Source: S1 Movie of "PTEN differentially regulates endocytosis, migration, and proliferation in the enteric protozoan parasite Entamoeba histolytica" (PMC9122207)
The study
The authors characterise EhPTEN1, the most highly expressed of six possible PTEN proteins in the trophozoite (the motile, feeding stage). PTEN enzymes remove a phosphate from the membrane lipid PtdIns(3,4,5)P3. They film tagged EhPTEN1 in living amoebae and test the effects of raising or lowering its level on several cell activities.

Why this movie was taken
It is part of the basic description of where the protein is in amoebae moving without added prey. Trophozoites of strain HM-1:IMSS cl6 express EhPTEN1 with GFP at its amino terminus (green). Expression level varies between cells, so some look bright and others dim. There is one panel with only the green signal, taken live on a glass-bottom dish with a Zeiss LSM780 confocal microscope (63× oil objective). Scale bar 10 µm. The frame interval is not stated and no clock is printed. A separate movie shows control amoebae expressing GFP alone.

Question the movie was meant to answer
Where in the living trophozoite is GFP-EhPTEN1, and does its distribution change as the cell moves and changes shape?

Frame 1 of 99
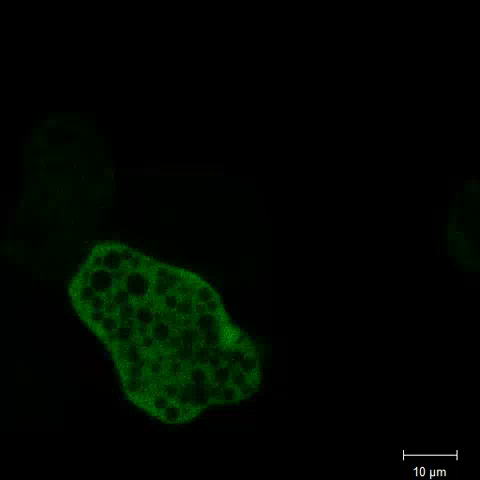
The Entamoeba trophozoite crawls by pushing out pseudopods, driven by its actomyosin cortex and internal pressure, and constantly takes up fluid and prey into vacuoles. PtdIns(3,4,5)P3 made by PI 3-kinase helps organise both activities, and PTEN removes its 3-phosphate to limit that signal. In Dictyostelium, PTEN sits on the membrane at the rear and sides while the lipid accumulates at the front. The movie asks whether EhPTEN1 is similarly polarised, or redistributes as this amoeba changes shape.

At the start, GFP-EhPTEN1 fills the cytosol of one strongly expressing trophozoite, about 40 µm long, and is excluded from many round compartments, which are probably mostly vacuoles; the nucleus cannot be identified with confidence. The protein is somewhat stronger along much of the cell margin and in a patch at an indentation beside a rounded lobe. That could mean recruitment to membrane or cortex, but vacuole-free peripheral cytoplasm would also look brighter because more cytosol lies in the optical section; the GFP-only control helps separate these. The lobes suggest an active, deformable cell, though one frame cannot show which end leads. Two neighbours are barely visible, consistent with low expression, though part of their dimness could come from lying out of focus.

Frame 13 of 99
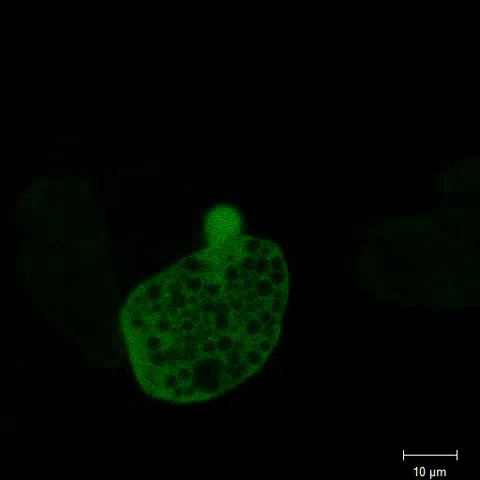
The trophozoite draws in its long axis and pushes out a series of protrusions from one side, each filled with GFP-EhPTEN1. A rounded, strongly fluorescent lobe first swells beside the indentation. As vacuoles move into that region, the strongest signal shifts along the margin to the next swelling, and a vacuole-free bulb about 7 µm wide then pops out on a short neck. This rounded form and abrupt appearance suggest a bleb-like pseudopod, in which actomyosin pressure drives cytosol through a weakened or detached patch of cortex, a known mode in this amoeba.

EhPTEN1 is therefore enriched in new protrusions, unlike the rear and side pattern of Dictyostelium PTEN. The signal fills the whole bulb rather than outlining its membrane, so the protein there is probably largely cytosolic. Exclusion of vacuoles explains at least part of the brightness; whether EhPTEN1 is also actively concentrated requires comparison with GFP alone.

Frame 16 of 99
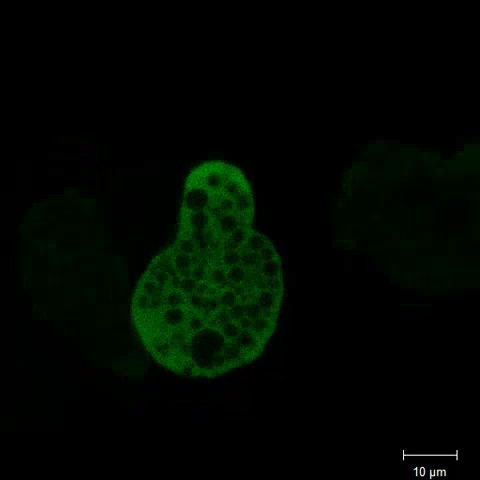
The trophozoite turns the bleb-like bulb into a broad leading pseudopod and begins moving its body into it. The bulb widens from about 7 to 12 µm and its tip advances roughly 8 µm, mostly in the first two steps before nearly stalling. The opposite end draws in by about 5 µm, consistent with rear contraction pushing cytoplasm forward, though the frames do not show myosin.

Vacuoles stream through the widening neck, and GFP-EhPTEN1, which had filled the bulb, stays strongest in a cap at the tip where vacuoles remain sparse. A vacuole-poor area on the rear flank is also bright. This strengthens the view that clear cytoplasm accounts for much of the enrichment, but the cap could still include some active recruitment; no sharp membrane rim appears.

A dim neighbour also extends a narrow projection and then broadens, so protrusion in this field is not confined to the strongly expressing cell.

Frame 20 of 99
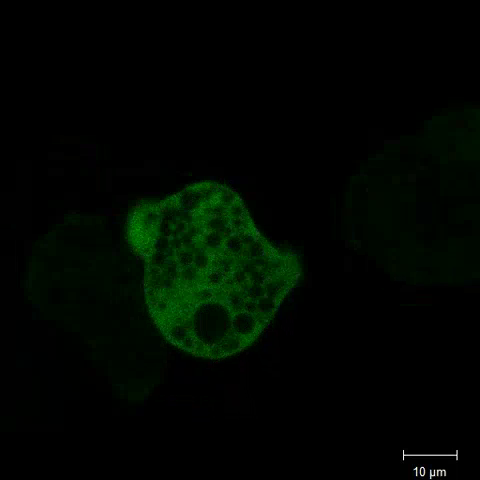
The trophozoite withdraws its leading pseudopod and starts two new protrusions on opposite flanks. The old tip stalls and its neck fills out, then the tip draws back about 4 µm while the rear moves in by a similar amount, shortening the cell from about 40 to 33 µm. A bulb swells rapidly from one side of the former neck, and a conical bulge appears on the other flank. Contraction may have raised internal pressure until cytosol broke out at weak patches of cortex, although pressure and cortex are not visible here.

GFP-EhPTEN1 follows the new activity: vacuoles crowd the old tip as its bright cap fades, while the nearly vacuole-free bulb becomes the brightest region. The enrichment is therefore transient rather than tied to a fixed front. The bulb looks brighter than the clear rear-flank cytoplasm, so vacuole exclusion may not explain everything, but differences in thickness or focus could contribute. The opposite bulge is no brighter than the body and has a blurred edge, so it may lie partly outside the focal plane.

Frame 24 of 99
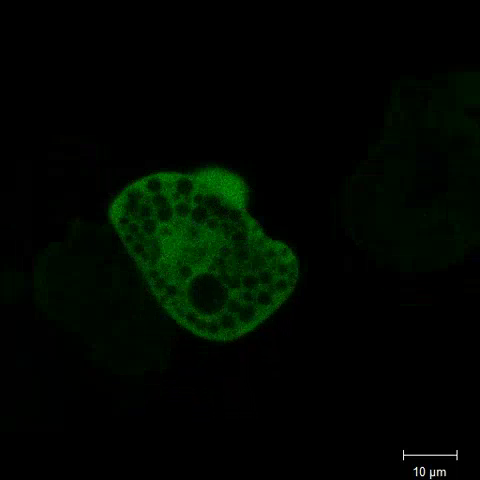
The trophozoite keeps its front going by making one bleb-like protrusion after another around the same end. Vacuoles enter the flank bulb, while a clear cap swells beside it, enlarges and flattens. Vacuoles then fill that area, and a new bulb about 10 µm wide bursts out close to the old tip. Rear margin and large vacuole move forward about 3 and 6 µm, consistent with continuing contraction.

GFP-EhPTEN1 moves with each clear protrusion and becomes less conspicuous as vacuoles arrive. The sharp inner edge of each cap suggests that remnants of the old cortex briefly hold vacuoles back while cytosol passes, though actin is not labelled. The caps outshine the vacuole-poor cell centre, but this alone does not show recruitment: in the control movie GFP alone also outshines the clear interior when it fills such caps, and small unresolved vacuoles could dilute the central signal. The opposite bulge rounds and fills with vacuoles without comparable brightening, so outward bulging alone does not concentrate the protein.

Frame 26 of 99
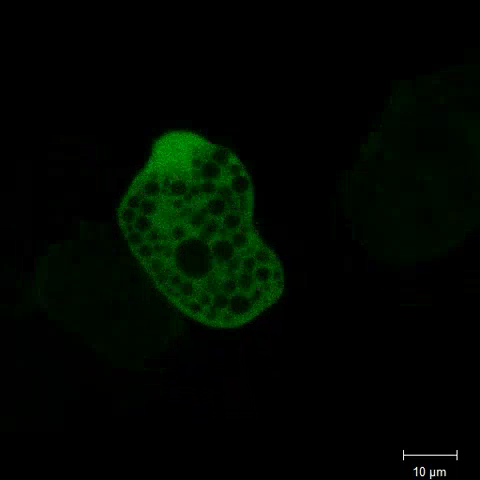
The trophozoite turns its run of separate blebs into a more sustained advance, lengthening from about 33 to 37 µm along its direction of travel. The bulb first swells outward while a smaller bulge appears beside it, at the site of the earlier flattened cap. Vacuoles then fill most of the bulb, and a clear cap about 11 µm wide pushes out between these two sites, so the foremost point gains nearly 7 µm in two similar steps. The rear margin follows by 2–3 µm but the large vacuole moves about 7 µm, suggesting that cytoplasm streams forward inside the cell, probably driven by rear contraction. The opposite bulge partly draws back, consistent with one front now dominating.

GFP-EhPTEN1 is again strongest in the newest clear cap, while the former bulb falls close to body brightness once vacuoles enter. Vacuoles also invade the formerly clear centre. The new cap grades into the cytoplasm behind it, favouring an exchangeable cytosolic pool over a stable membrane-bound one; active enrichment remains possible.

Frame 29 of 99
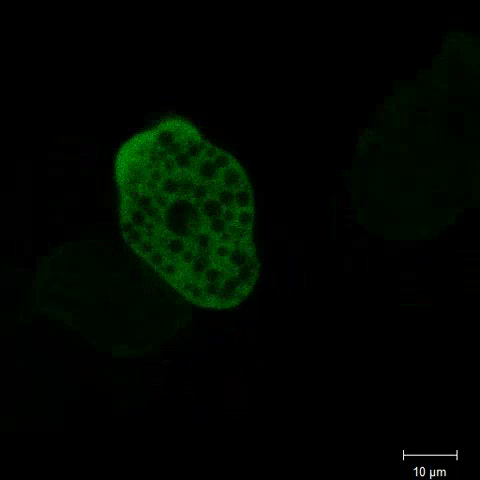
The trophozoite keeps advancing by alternating blebs at one front, while its interior flows steadily forward. A clear bulb about 9 µm wide bursts from the side of the previous cap, then broadens slightly while the foremost tip stays almost still. Vacuoles enter the bulb's base, and a second bulge then lifts the tip by 2–3 µm. The large vacuole moves forward about 8 µm and the rear about 3.5 µm, both in fairly even steps, so rear contraction probably continues while the cortex gives way intermittently at the front. The opposite bulge withdraws further, strengthening the idea that one front dominates.

GFP-EhPTEN1 fills the side bulb, then narrows to a marginal crescent as vacuoles encroach. The newest bulge already has a vacuole at its base and is dimmer than the crescent, so novelty alone does not set brightness; clear cytoplasm matters, although the bulge's soft edge suggests that focus may contribute. The crescent grades inward without a sharp membrane line.

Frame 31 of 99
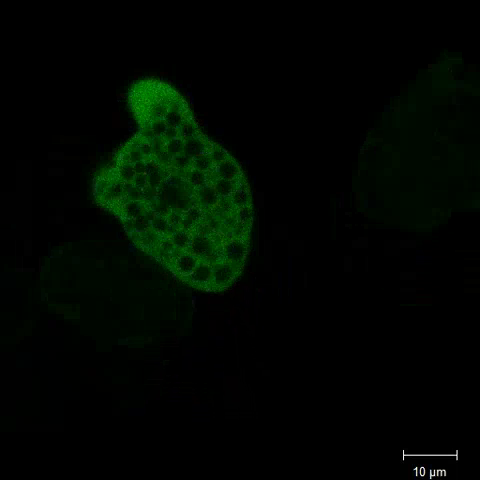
The trophozoite converts the small bulge at its tip into the dominant leading pseudopod, and the cell lengthens from about 37 to 41 µm. A clear bulb about 8 µm wide bursts roughly 5 µm forward in the first step, then gains only about 2 µm as it widens to 11 µm and vacuoles enter its base: rapid bleb-like expansion followed by slower filling. The large vacuole and rear margin move forward by about 5 and 3 µm, and the opposite bulge disappears into the body outline, consistent with continuing rear contraction. A smaller protrusion emerges behind the former crescent, so other patches of cortex probably still yield even with one front leading.

GFP-EhPTEN1 fills the new bulb diffusely as the old crescent fades among vacuoles. The tip bulge, dimmer earlier, brightens as its clear volume grows, whereas the vacuole-containing flank protrusion brightens only modestly. This favours cytosolic filling, although the flank's soft edge leaves focus as a possible contributor.

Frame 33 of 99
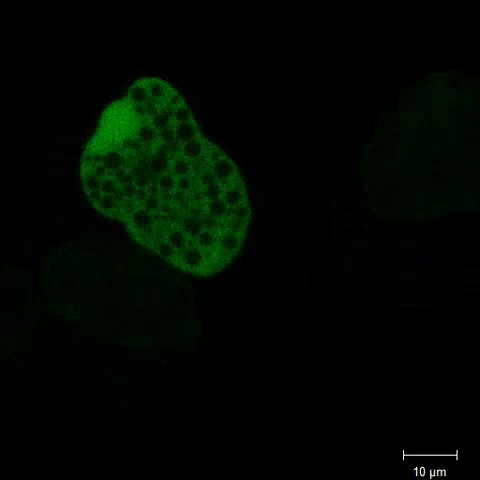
The trophozoite stalls at its tip and redirects protrusion to the notch between the tip and the flank lobe. The flank lobe first broadens with a soft-edged bright margin; then a clear bulb, about 10 µm along its base, fills the notch within one step, while vacuoles occupy the old tip. The tip was therefore only briefly dominant. The rear still draws in by about 3 µm, shortening the cell to roughly 37 µm, so contraction probably drives cytosol through newly yielding cortex, although the soft edge suggests part of the bulb may have begun outside the focal plane.

GFP-EhPTEN1 fills the new bulb almost evenly and drops to body level at the old tip. Vacuoles also leave the extreme rear, which brightens modestly, as vacuole exclusion predicts. It stays dimmer than the bulb, leaving room for front enrichment or a difference in thickness. A dim neighbour withdraws its narrow projection.

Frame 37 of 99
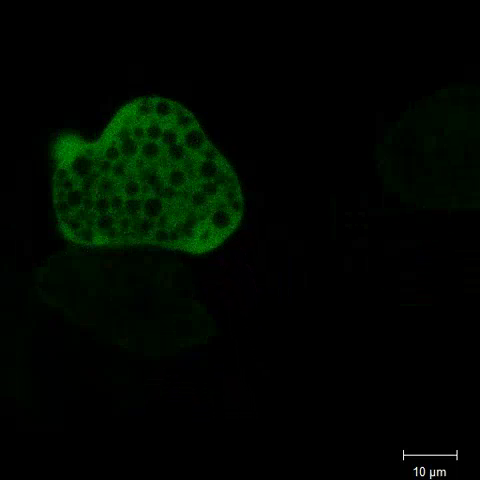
The trophozoite turns, shifting protrusion from its old tip to the flank lobe beside the dim neighbour. The tip draws back about 3.5 µm and the rear moves in about 4 µm, shortening the old axis to roughly 30 µm, while the flank lobe extends about 5 µm sideways. A soft-edged bulge first appears at the lobe's far side, then vacuoles fill the broadened lobe, and in the last step a bulb about 6 µm wide bursts from its other corner. Contraction at both ends probably forces cytoplasm into this new front. The margin facing the neighbour flattens, perhaps because contact limits expansion there.

GFP-EhPTEN1 retreats to a thinning crescent at the former notch bulb as vacuoles enter, and fills the new bulb, whose blurred edge suggests it lies partly out of focus. The vacuole-poor rear now approaches the crescent's brightness, which weakens the case for front-specific enrichment and favours exclusion of vacuoles from clear cytoplasm at either end.

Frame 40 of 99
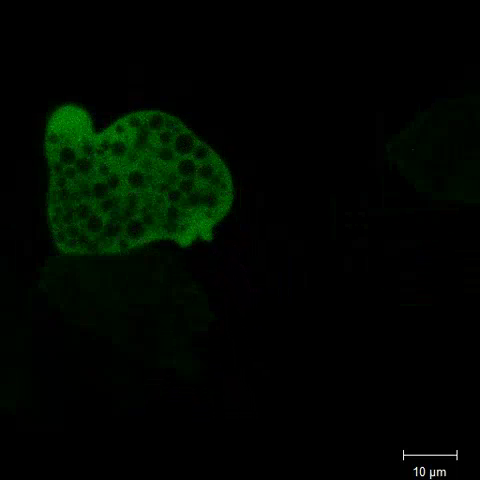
The trophozoite commits to its newest bulb as a front while its opposite end crumples into what is probably a uroid, the contractile tail of a crawling amoeba. The bulb rises about 4 µm in the first step, gains roughly 1.5 µm in the next and then stalls, widening from 6 to about 8 µm: another rapid bleb-like expansion. The old tip sinks by 2–3 µm and the rear draws in about 2 µm, where its smooth corner folds into two small, stubby projections, consistent with cortical contraction leaving excess surface behind.

GFP-EhPTEN1 fills the clear bulb evenly, without a rim, while a few vacuoles reach its base. The folded rear is now the second main bright region, roughly 85–90% as bright as the bulb and about twice the vacuole-filled body, and it brightens slightly as it folds. Both ends are poor in vacuoles, so clear cytoplasm explains most of this two-ended pattern, and the small remaining difference could be thickness. Closely packed folds could also add a little membrane-bound protein at the rear, which this section cannot exclude, although no sharp outline marks them.

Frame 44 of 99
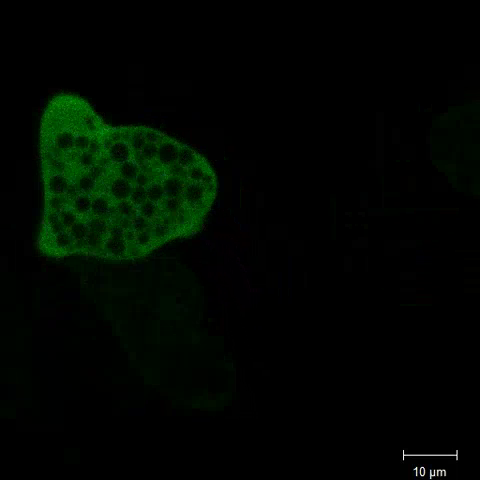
The trophozoite enlarges its front gradually, without another abrupt bleb, while the opposite end keeps shortening. The pseudopod tip advances about 2 µm in small steps and its neck widens. Several vacuoles enter the base midway, but a larger clear zone then replaces them, suggesting renewed cytosolic inflow or displacement of vacuoles out of focus. The rear draws in about 3 µm and its stubby projections merge into a smooth margin, so the proposed uroid was at most transient.

GFP-EhPTEN1 fills the broader pseudopod diffusely, still without a membrane rim, and grades into the body behind it. A corner beside the dim neighbour also extends about 3 µm and brightens as its outermost cytoplasm clears of vacuoles. That neighbour lengthens and moves away, perhaps releasing a constraint there. Brightening in this second protrusion shows that enrichment is not confined to one leading tip, and again fits vacuole exclusion, though recruitment remains possible.

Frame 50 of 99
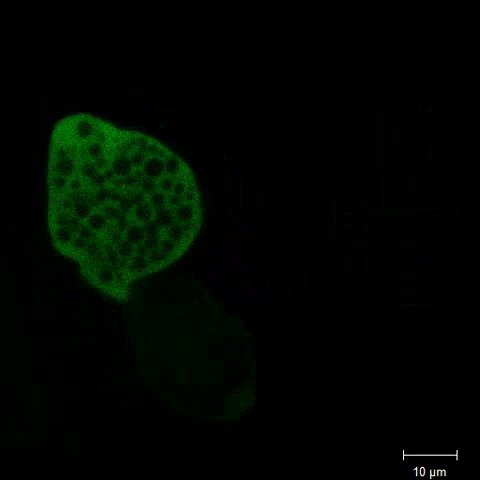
The trophozoite gives up its leading pseudopod and redirects protrusion to the side facing the dim neighbour. The old tip holds still for two steps, then sinks about 4 µm as a large vacuole moves close to its end. The opposite end draws in by roughly 3 µm, rounding the cell. The corner that had extended withdraws, so that protrusion did not develop into a front. Next to it, a bulge pops out by about 3 µm in one step, then lengthens more slowly and ends in an angular tip against the neighbour. As the neighbour's near end has moved away, relief of contact may have helped, with contraction probably supplying the pressure.

GFP-EhPTEN1 shrinks to the clear cytoplasm around the old tip and shoulder, and fades in the withdrawing corner as vacuoles enter. It brightens diffusely in the new protrusion, mainly toward its tip, and a vacuole soon enters its base. The neighbour also gains a brighter patch at its far end, probably a clear protrusion, suggesting that this pattern is not peculiar to strong expression.

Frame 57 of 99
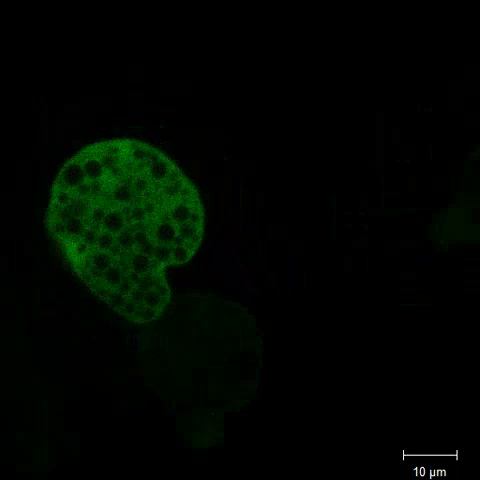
The trophozoite pours its body into the protrusion beside the dim neighbour, making a slower, vacuole-filled front rather than another clear bleb. The old tip sinks and rounds off by about 5 µm while the new tip gains about 4 µm, mostly early. It then stalls and swells from a point into a blunt lobe. Overall length barely changes, so cytoplasm is being transferred between ends, probably by contraction at the old tip. A cleft deepens between lobe and body, perhaps where stiffer cortex resists expansion.

GFP-EhPTEN1 falls to body level or below in this lobe as vacuoles pack it to the tip, so advance alone does not concentrate the protein. Clear cytoplasm inside the body stays relatively bright, again favouring vacuole exclusion. A flank patch brightens late and exceeds it, leaving local recruitment possible, though its blurred outer edge could be an out-of-focus bulge. The neighbour loses its old bright patch and extends a slightly brighter projection elsewhere.

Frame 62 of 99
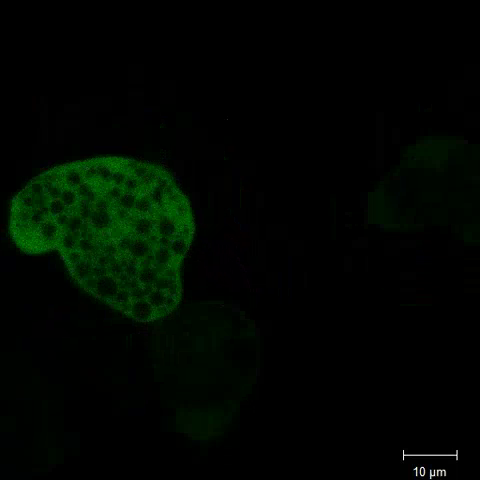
The trophozoite redirects protrusion away from the dim neighbour, breaking out beside the bright flank patch. A soft-edged bulge extends about 4 µm in its first step, then 2 and 1 µm, before its tip stalls and swells from a wedge into a rounded lobe about 9 µm across, again bleb-like. The old tip sinks about 3.5 µm and the opposite side draws in slightly, so contraction probably supplies the pressure. The lobe beside the neighbour gains no ground, and its cleft largely fills out, so any cortical constriction there was temporary.

GFP-EhPTEN1 brightened in the flank patch before this outbreak, so the patch probably marked clear cytoplasm gathering at a yielding site; early recruitment could look the same. The patch then fades to near body level as the signal fills the new tip, narrowing to its lower end as vacuoles enter. The stalled, vacuole-packed lobe stays dimmer. A distant dim amoeba also advances with a slightly brighter leading lobe, suggesting that strong expression is not required.

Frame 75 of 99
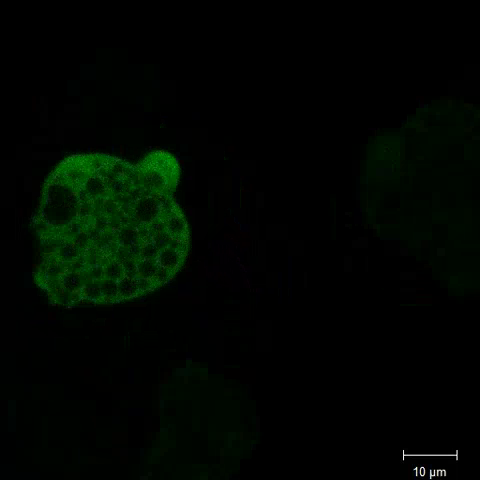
The trophozoite stops advancing and probably takes up fluid by macropinocytosis at two places. At its former shoulder two short lips rise, deepen into a cup around an unlabelled space, then close to leave a compartment about 4 µm wide, which sinks towards the bulb's base and loses contrast, perhaps by leaving focus. At the opposite notch a second pair of lips meets one step after the first cup seals, leaving a slot about 2 µm by 4 µm that fades over the next three steps. Both sequences suggest uptake, although out-of-plane connections are unresolved. Meanwhile, the last front withdraws about 5 µm and the lobe facing the departing neighbour about 3 µm. The withdrawn side becomes ragged, consistent with contraction leaving excess membrane.

GFP-EhPTEN1 is present in the lips and around the closed compartment, whereas Dictyostelium PTEN is excluded from macropinocytic cups [PMC6304743]. Still, the forming lips are only about a quarter brighter than clear interior cytoplasm, no more than the lips of cup-like folds in the control cell with GFP alone, and no sharp ring follows the compartment inward. Signal also gathers where the notch closed, but is strongest later, as the bulb's tip clears, again favouring cytosolic filling. A vacuole about 6 µm wide gradually sharpens near the withdrawn front, so it probably entered focus; its origin is unseen.

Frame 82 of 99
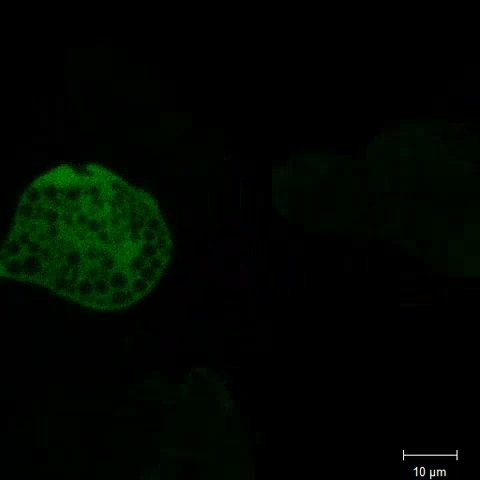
The trophozoite dismantles its old bulb and reverses, making a new front on the side that had been ragged. Vacuoles pack the bulb, which shrinks to a thin spike and then merges with the outline, consistent with contraction. The ragged margin first smooths and moves outward about 2 µm, probably unfolding spare membrane. A small clear point then pops out there, widens as vacuole-filled cytoplasm follows, and leaves the field while the opposite margin draws in about 3 µm.

GFP-EhPTEN1 brightens in that point and in a clear shoulder, but also in a vacuole-poor band deep inside the cell, away from any visible edge. This again favours a cytosolic pool revealed by vacuole exclusion. At the shoulder, a thinly covered unlabelled pocket becomes an open notch between bright lips: perhaps another macropinocytic cup crossing the focal plane, or a compartment opening outward.

The distant dim amoeba thrusts out a lobe about 15 µm long in two steps, briefly brighter at its tip, then slows, so rapid bleb-like advance does not require strong expression.

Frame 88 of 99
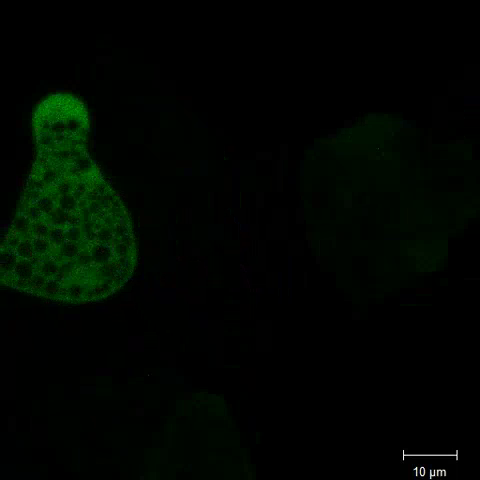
The trophozoite redirects again, bursting a new pseudopod from its former shoulder, roughly at right angles to the front that left the field. First the notch between the lips flattens out. No closed compartment appears beneath it, so this interval gives no support for uptake there. A soft-edged bulge then rises about 2 µm, a bulb about 5 µm wide shoots out beside it by about 7 µm, and the tip gains another 5 µm as the bulb doubles in width. The opposite flank draws in about 6 µm, so contraction probably drives this bleb-like outflow.

GFP-EhPTEN1 concentrates in the bulge before the bulb emerges next to it, then fades there as vacuoles stream through the neck and the signal fills the clear cap. Gathering cytosol explains this, although early recruitment could look the same. The cap outshines a clear patch near the opposite margin, leaving thickness or modest enrichment open; it still has no membrane rim.

The distant dim amoeba withdraws its long lobe by about 5 µm and broadens.

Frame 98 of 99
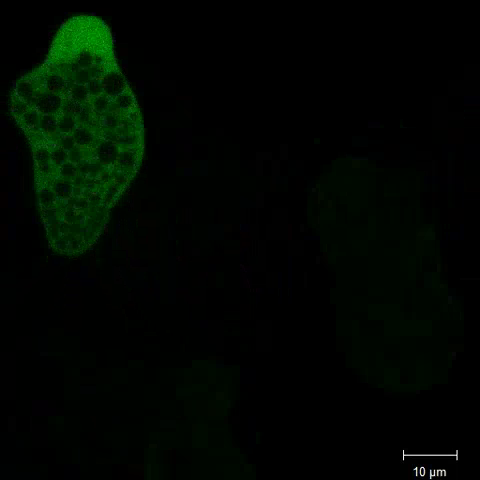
The trophozoite reels in the front that had left the field and becomes a single column, with its former shoulder now leading. The tip gains about 5 µm, then stalls as vacuoles fill it. A clear bulb bursts from its side to the field edge, the clear zone spreads across the top, and a new bulb about 11 µm wide pushes forward as the side lobe fills with vacuoles and draws back. The rear moves in about 9 µm, fastest late, and tapers with a fold-like line along one flank, consistent with contraction driving these bleb-like outflows.

GFP-EhPTEN1 thins to a crescent during the stall, then fills each clear bulb diffusely, again without a membrane rim. The narrowed rear is the dimmest region although large vacuoles have left it, further evidence against Dictyostelium-like rear enrichment; small vacuoles or thinness could contribute. Across the movie, the protein behaves as a mobile, largely cytosolic pool, transiently strongest in vacuole-free protrusions. GFP alone does much the same in the control movie: its brightest marginal cytoplasm is typically about 1.4 times its clear interior, against about 1.5 here. Active concentration of EhPTEN1 is therefore at most modest and remains unproven from one cell of each.

The distant dim amoeba elongates in the opposite direction, so no shared directional cue is evident.

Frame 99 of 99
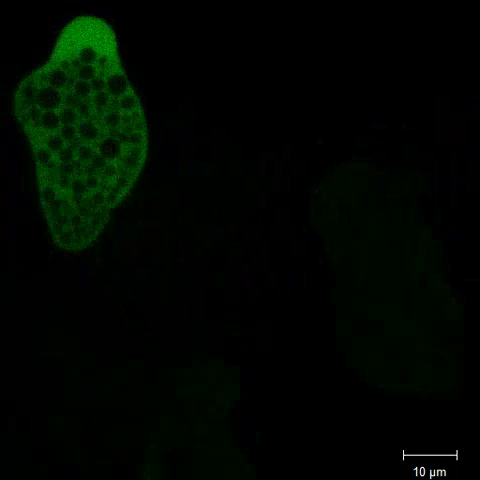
The trophozoite continues the same advance but does not start a new bleb. The tip stays still, while the rear draws in by about 1 µm and several vacuoles in the body move forward by a few tenths of a micrometre. The cell also slides about half a micrometre sideways, which may be its own movement or slight drift. Rear contraction therefore probably continues to push cytoplasm forward while the front pauses, the same separation of internal flow from intermittent cortical yielding seen earlier.

GFP-EhPTEN1 still fills the leading cap diffusely, with no membrane rim. A vacuole presses slightly further into its base, the usual start of filling, and the cap has dimmed only slightly. The tapered rear remains the dimmest region. One step adds little, but it leaves the overall picture unchanged: a largely cytosolic protein strongest in vacuole-free protrusions, much as GFP alone is in the control movie, with no clear sign here of active recruitment.

